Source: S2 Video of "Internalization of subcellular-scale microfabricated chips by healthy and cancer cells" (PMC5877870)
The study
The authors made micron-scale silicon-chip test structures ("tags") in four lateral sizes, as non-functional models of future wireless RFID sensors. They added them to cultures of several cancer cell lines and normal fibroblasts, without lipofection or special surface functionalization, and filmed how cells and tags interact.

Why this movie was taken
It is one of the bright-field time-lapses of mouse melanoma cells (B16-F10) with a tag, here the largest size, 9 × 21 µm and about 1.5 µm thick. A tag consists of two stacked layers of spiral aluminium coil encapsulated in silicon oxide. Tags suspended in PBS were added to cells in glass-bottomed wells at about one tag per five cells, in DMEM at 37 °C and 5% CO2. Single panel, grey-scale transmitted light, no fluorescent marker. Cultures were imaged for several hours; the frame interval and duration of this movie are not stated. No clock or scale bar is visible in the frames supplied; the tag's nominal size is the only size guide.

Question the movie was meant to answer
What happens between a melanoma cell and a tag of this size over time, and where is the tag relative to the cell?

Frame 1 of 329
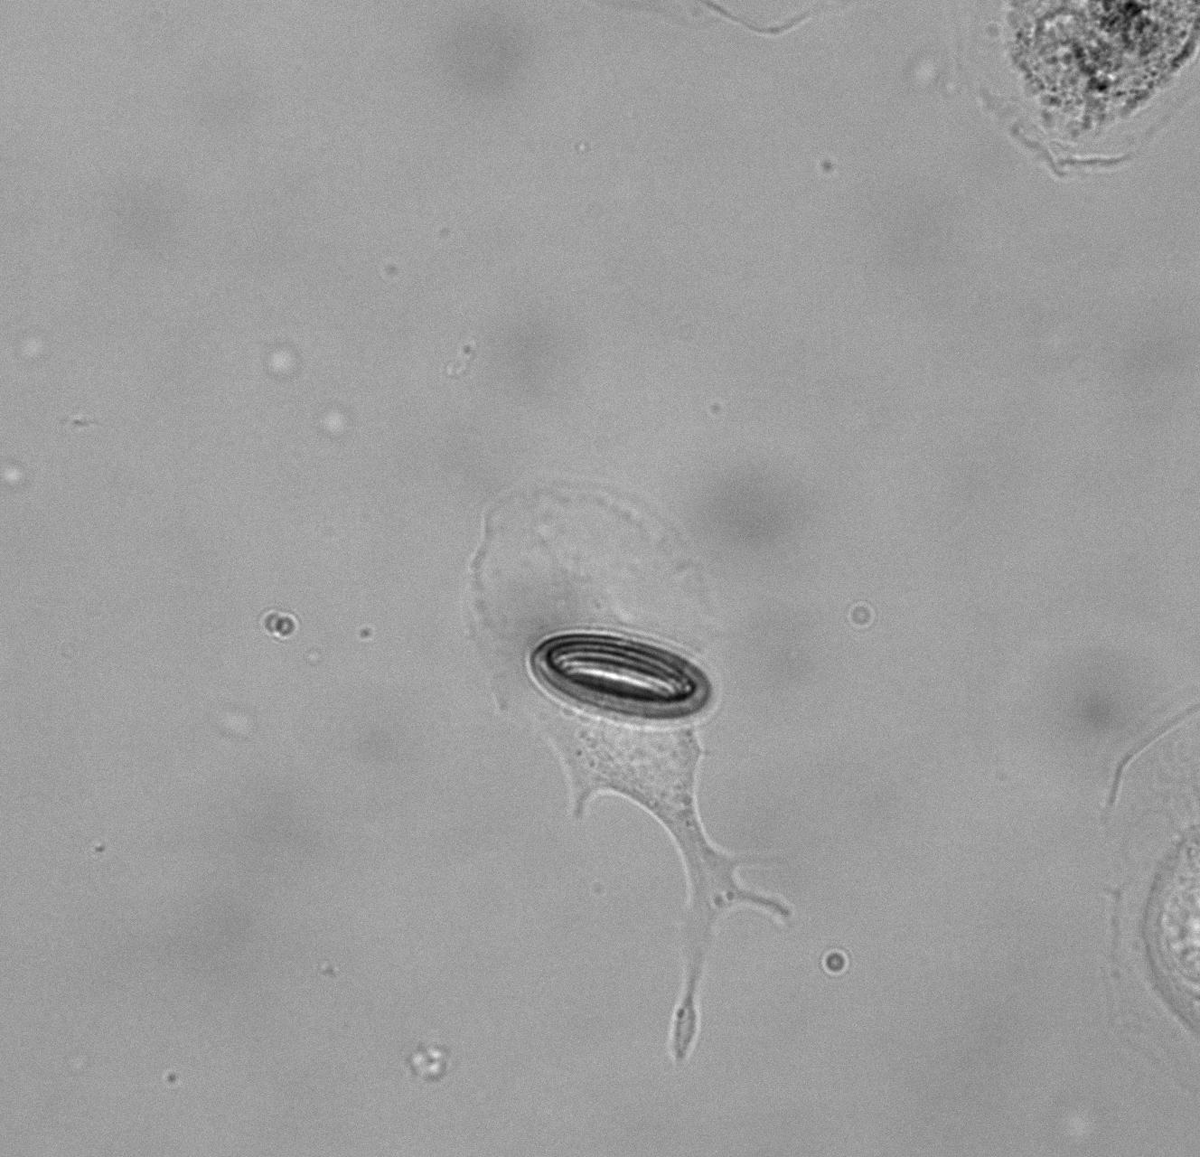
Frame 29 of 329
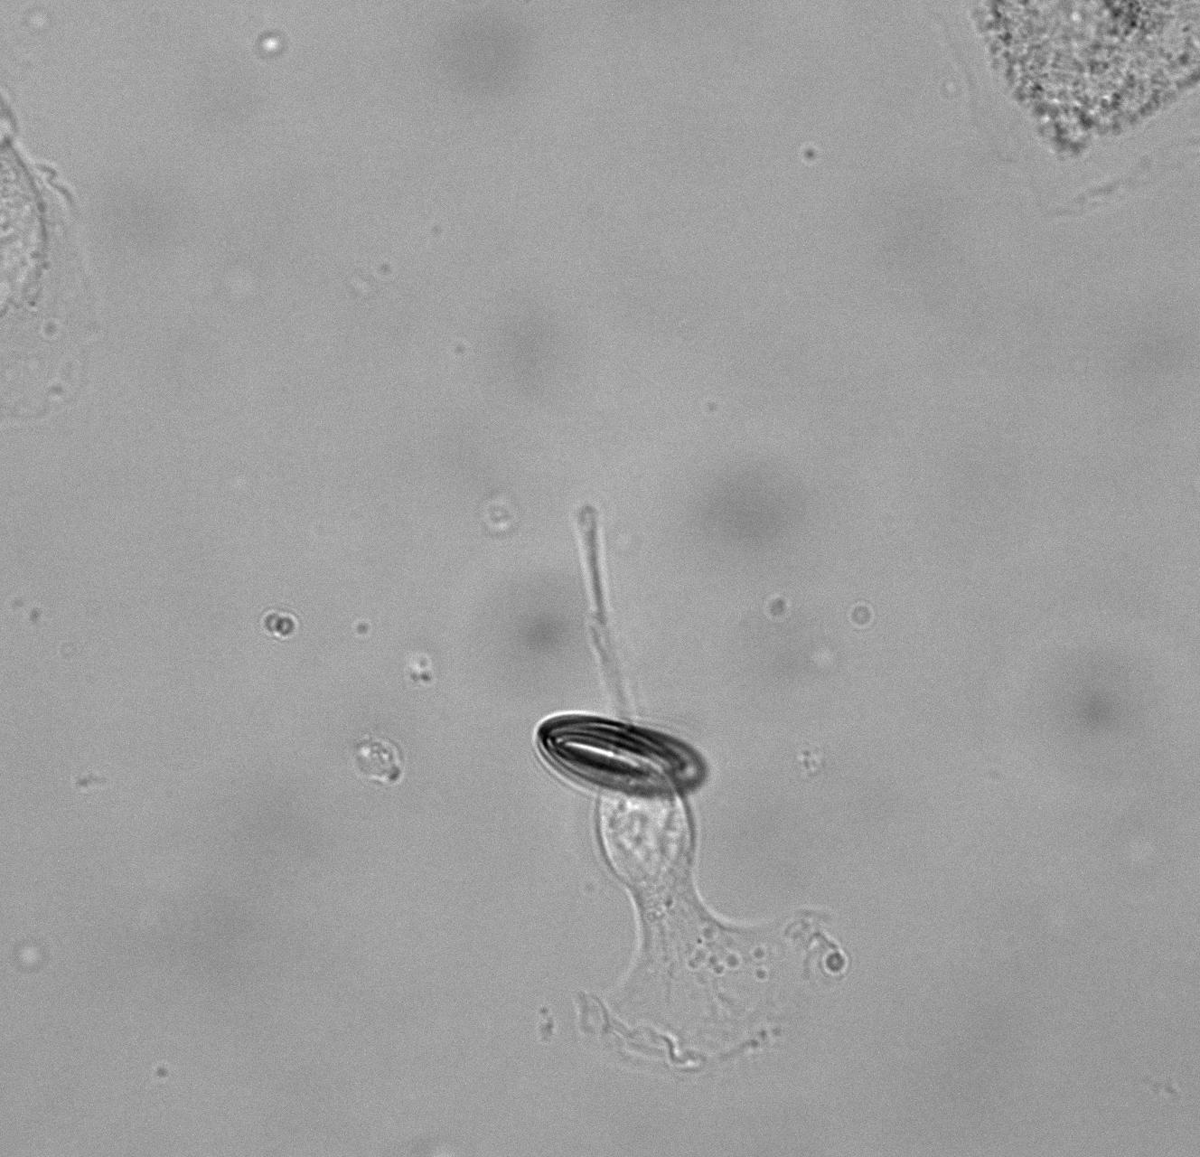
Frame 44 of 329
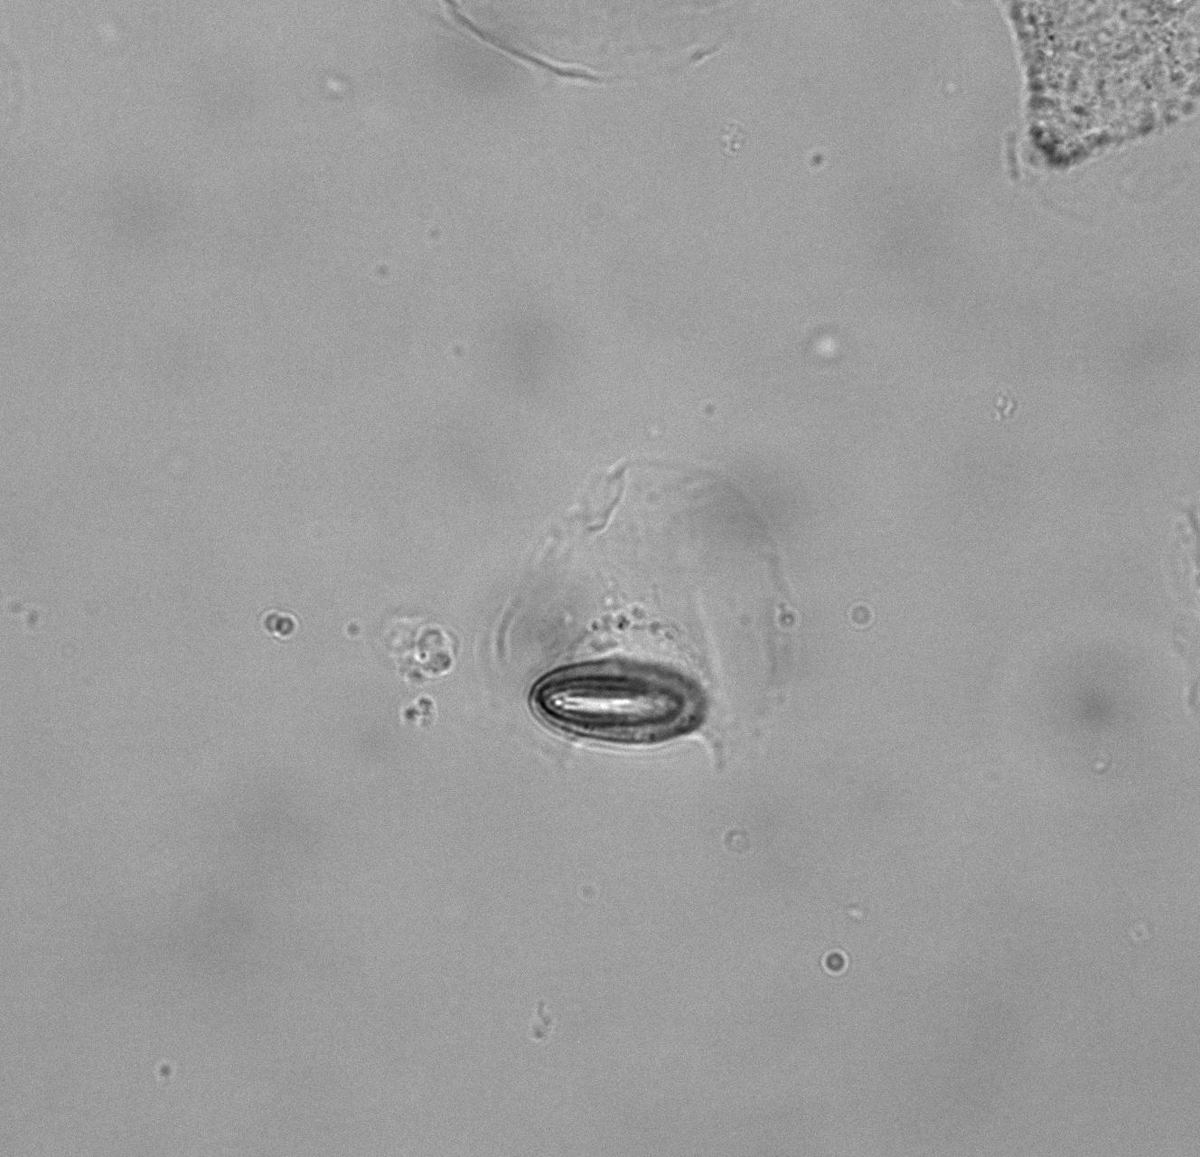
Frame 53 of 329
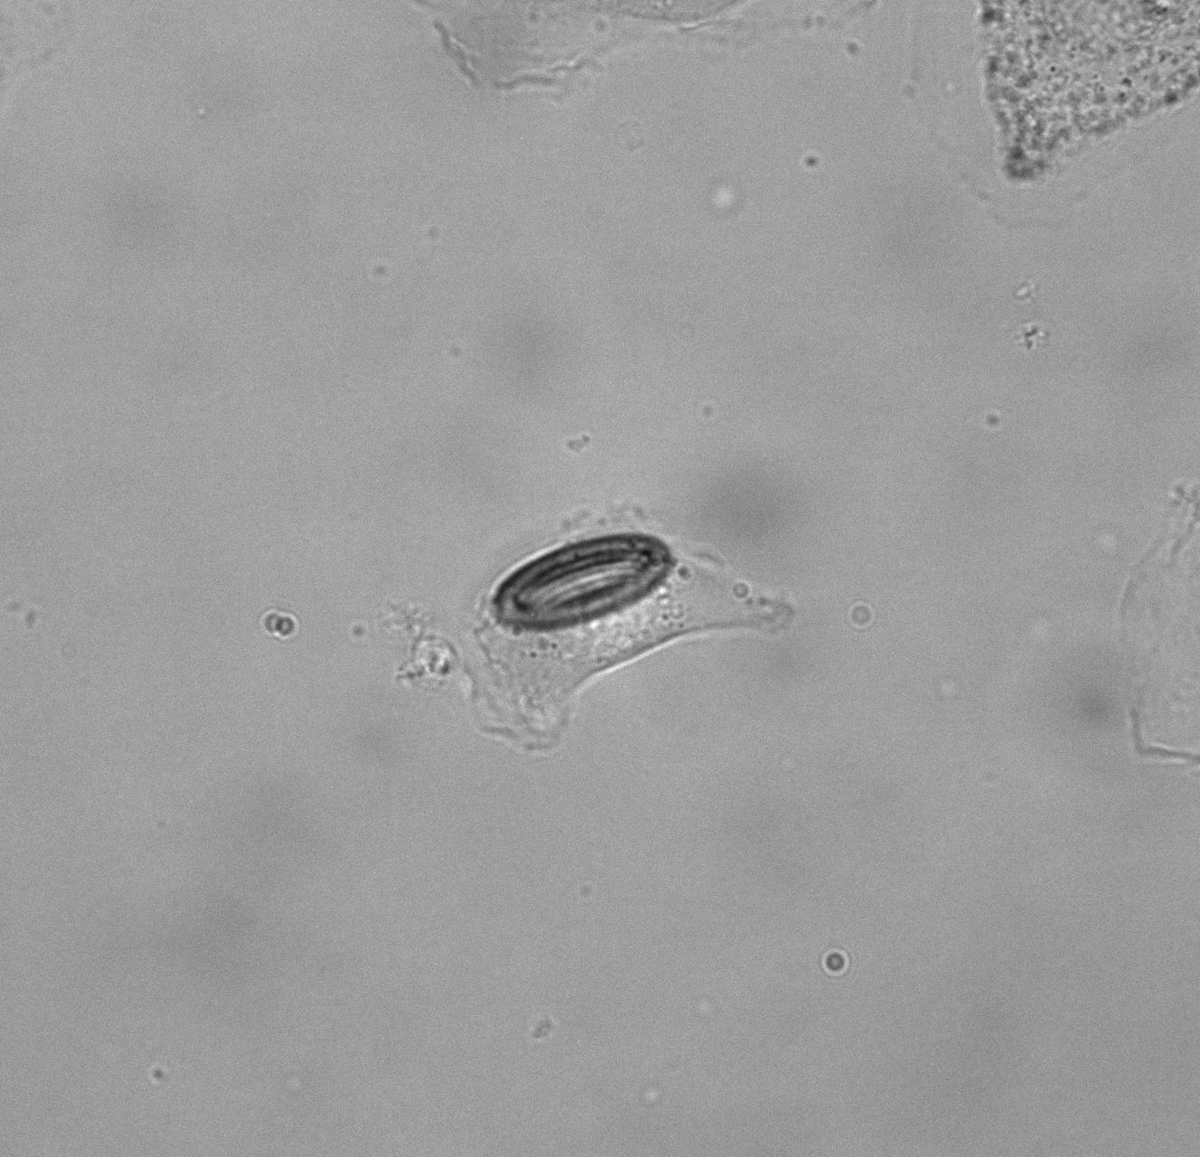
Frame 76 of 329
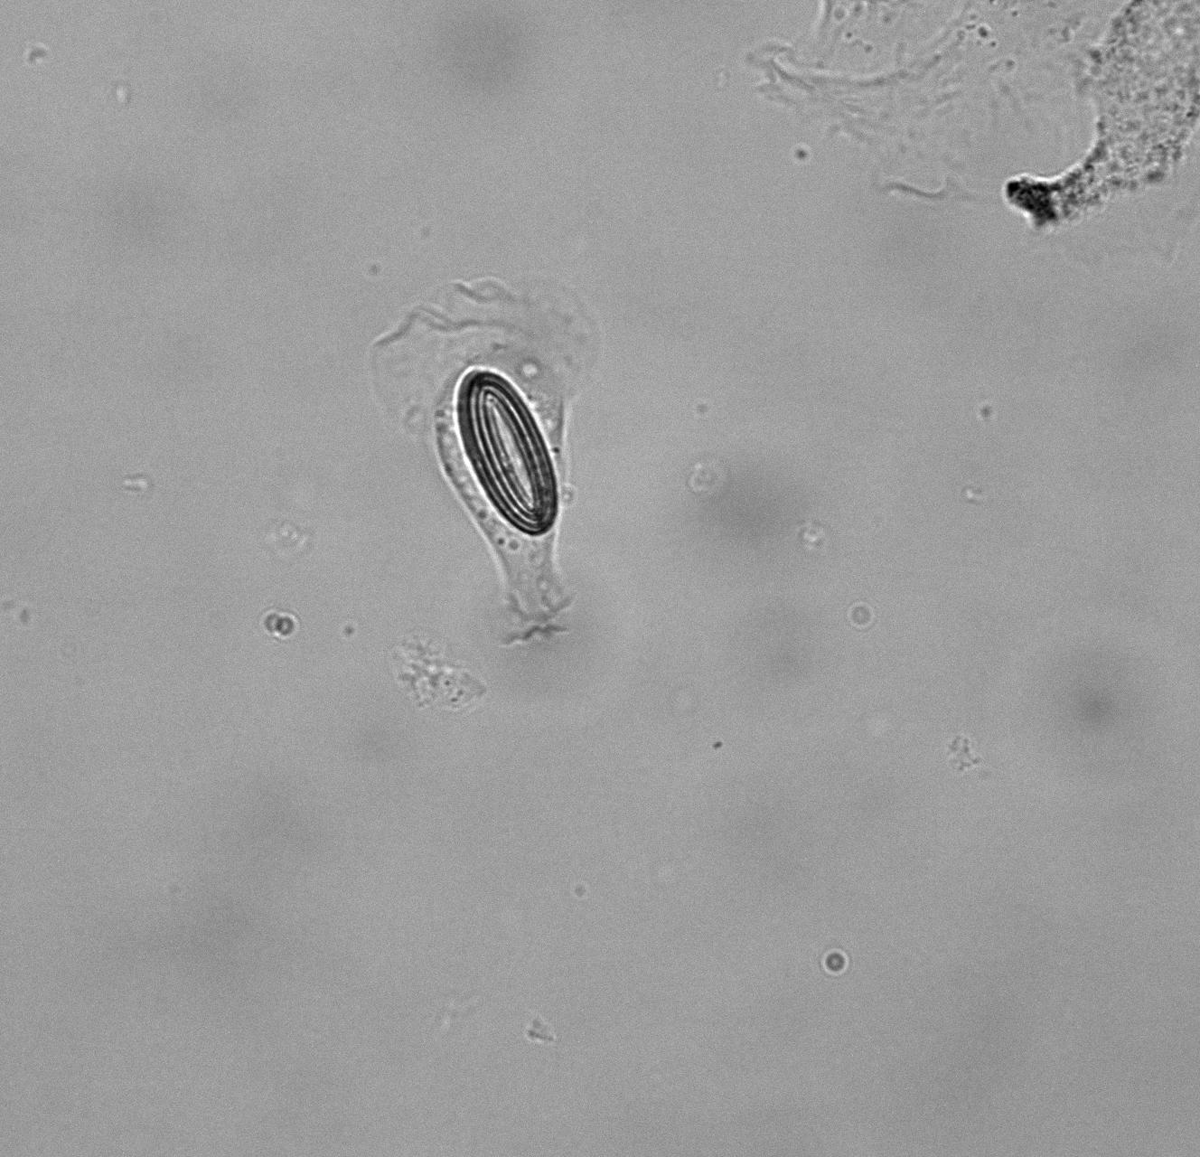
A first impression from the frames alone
Tag goes from crossing the cell axis to lying along it at about the time of suspected uptake. Seen: in frames 1-44 the tag mostly lies across or oblique to the body and its processes (1, 10, 19, 29, 38, 44). From about frame 66 it lies nearly parallel to the elongated body in most sampled frames (66, 75, 76, 94, 99, 104, 132, 140, 160-169). The change coincides with the coil coming level and sharp and with ruffles spreading round its free end. The notes track swivelling but not this change in coupling. Inference: a plate held at a small patch can sit at any angle, whereas one inside a tensed body or tight membrane sleeve would be turned along the axis. Orientation might therefore report enclosure without fluorescence. Alternative: a 21 µm object can only fit lengthwise in a narrow body, whether above or inside. Frame 53 already looks fairly parallel, and frames 261-272 are transverse again.

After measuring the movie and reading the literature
Chip lines up with cell, but not lastingly
In one melanoma cell, a 21 µm chip that first lay obliquely at one end of the cell later lay along the body, but the alignment began before the suspected uptake and was lost again at least once, so on this evidence the angle cannot show whether the chip is inside.

The deciding test, tags proven inside against tags proven on the surface, cannot be run here: none of the movies examined has a marker separating the two. What follows concerns angle in one cell, not uptake.

The first reader saw a plate lying across a melanoma cell and later along it, and asked whether lying lengthwise could mean it had been swallowed. The two states are real. The tag was fitted in every frame and the cell axis measured to frame 252. At frames 1-40 the tag is about 45° off the axis, oblique rather than crosswise, near one end of the cell. At frames 66-113 it is within about 8° (83% of frames below 20°), and about 17° by frames 149-178. Leaving out the tag's own pixels hardly alters this.

But it is not one switch at frame 66. The tag is already aligned at 41-58 (8°), then overhangs the cell edge at about 39° in 59-65 (7 of 7 frames usable), then lines up again. A second loss, at 179-200 (59°), is less secure: 13 of 22 frames are usable and one mask takes in a neighbour. By eye it is transverse at 261 and 272. The before/after contrast has p = 0.03, on a split chosen from the same data.

Among other movies the change at uptake was testable in none. A lengthwise tag in an elongated cell recurs in 2 of 2 measured (S1: 12 of 15 samples below 20°; S5: 30 of 42). In S1, a tag the authors call internalized then turns to 62-70° in two well-defined samples and realigns. If the authors are right, an internal tag need not stay aligned.

My favoured reading, at about 60%, is geometry and position: a stiff plate centred on a narrow body lies along it, above or within. It is an inference. Angle follows distance from the cell's centre only modestly (r 0.49), and some measurements go against it: the tag is oblique at the start although its rim is mostly covered, and misaligned at 179-200 with rim cover about 0.9. The cell may also take its shape from the tag. Enclosure is not excluded.

The paper shows oblique and lengthwise panels in Fig 2b but, in the text read, does not measure or discuss angle. Its Fig 3a appears to show frame 1 of this movie as a delivered tag, at odds with the later uptake in Fig 2b. The nearest work opened outside it is rod turning on vesicles. What is left as new is small: an angle series with reversals in one cell. As an uptake readout, alignment is unsupported.

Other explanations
1. Enclosure turns the tag, so angle reports uptake (about 20%). For: the longest aligned run follows f66, with a sharp coil and ruffles at the free end. Against: aligned at f41-58 before that, misaligned at f179-200 after it (13 of 22 frames usable), and transverse for a time in S1 in a tag the paper calls internalized. Not excluded: f41-58 could be a first, incomplete engulfment, since inside and outside are unknown throughout; fast reorientation inside would also fit S1.
2. The tag shapes the cell, so the axis follows the tag (about 15%; may act together with the favoured account). For: outline hung from the tag tips at f191-203. Against: long processes at f1-38 ignore the tag. No lead-lag test.
3. Segmentation or sampling artefact (about 5%). Against: holds with the tag area removed and with the body axis, and by eye. The apparent single change point near f66 is partly a sampling effect, since few sheet frames covered f41-58.

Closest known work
Nearest opened: PMC5877870 (source). Same: the same event, with oblique and lengthwise panels in Fig 2b. Left as new: only the frame-by-frame angle series and its reversals in 1 cell.
PMC11025115 (opened, passages): rods on giant vesicles turn from parallel to perpendicular to the membrane in side-first engulfment, or enter tip-first without turning. Same: orientation changes with wrapping. Differs: angle to membrane, no cells or cell axis.
PMC11339096 (opened, passages): silicon oxide microchip shape and macrophage uptake; contact orientation suggested to affect wrapping; no tag-to-axis angle in the passages read.
PMC8446022 (opened, no match for align, orient, rotat): intracellular magnetic chips.
PMC6549298 and PMC7279308: title and opening only, not opened.

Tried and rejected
Elongation as driver (r 0.09). One change point at f60-76 (rejected: 8° at f41-58, 39° at f59-65). Coil levelling as a step at f66 (ratio already 0.43 at f41-58). Position as a sufficient cause (rejected as sufficient: misaligned at f179-200 with rim cover about 0.9). Rotation coupling as an uptake mark (too few steps). Whole-cell axis alone (contaminated by debris; repeated with tag removed and body only). S5 after f55 (contact with another cell; also, some S5 masks take in a thin process or neighbour, so its angles are approximate). S1 from about f372 (masks spread into neighbours). S10 and S12 not measured; S3 opened but not examined.

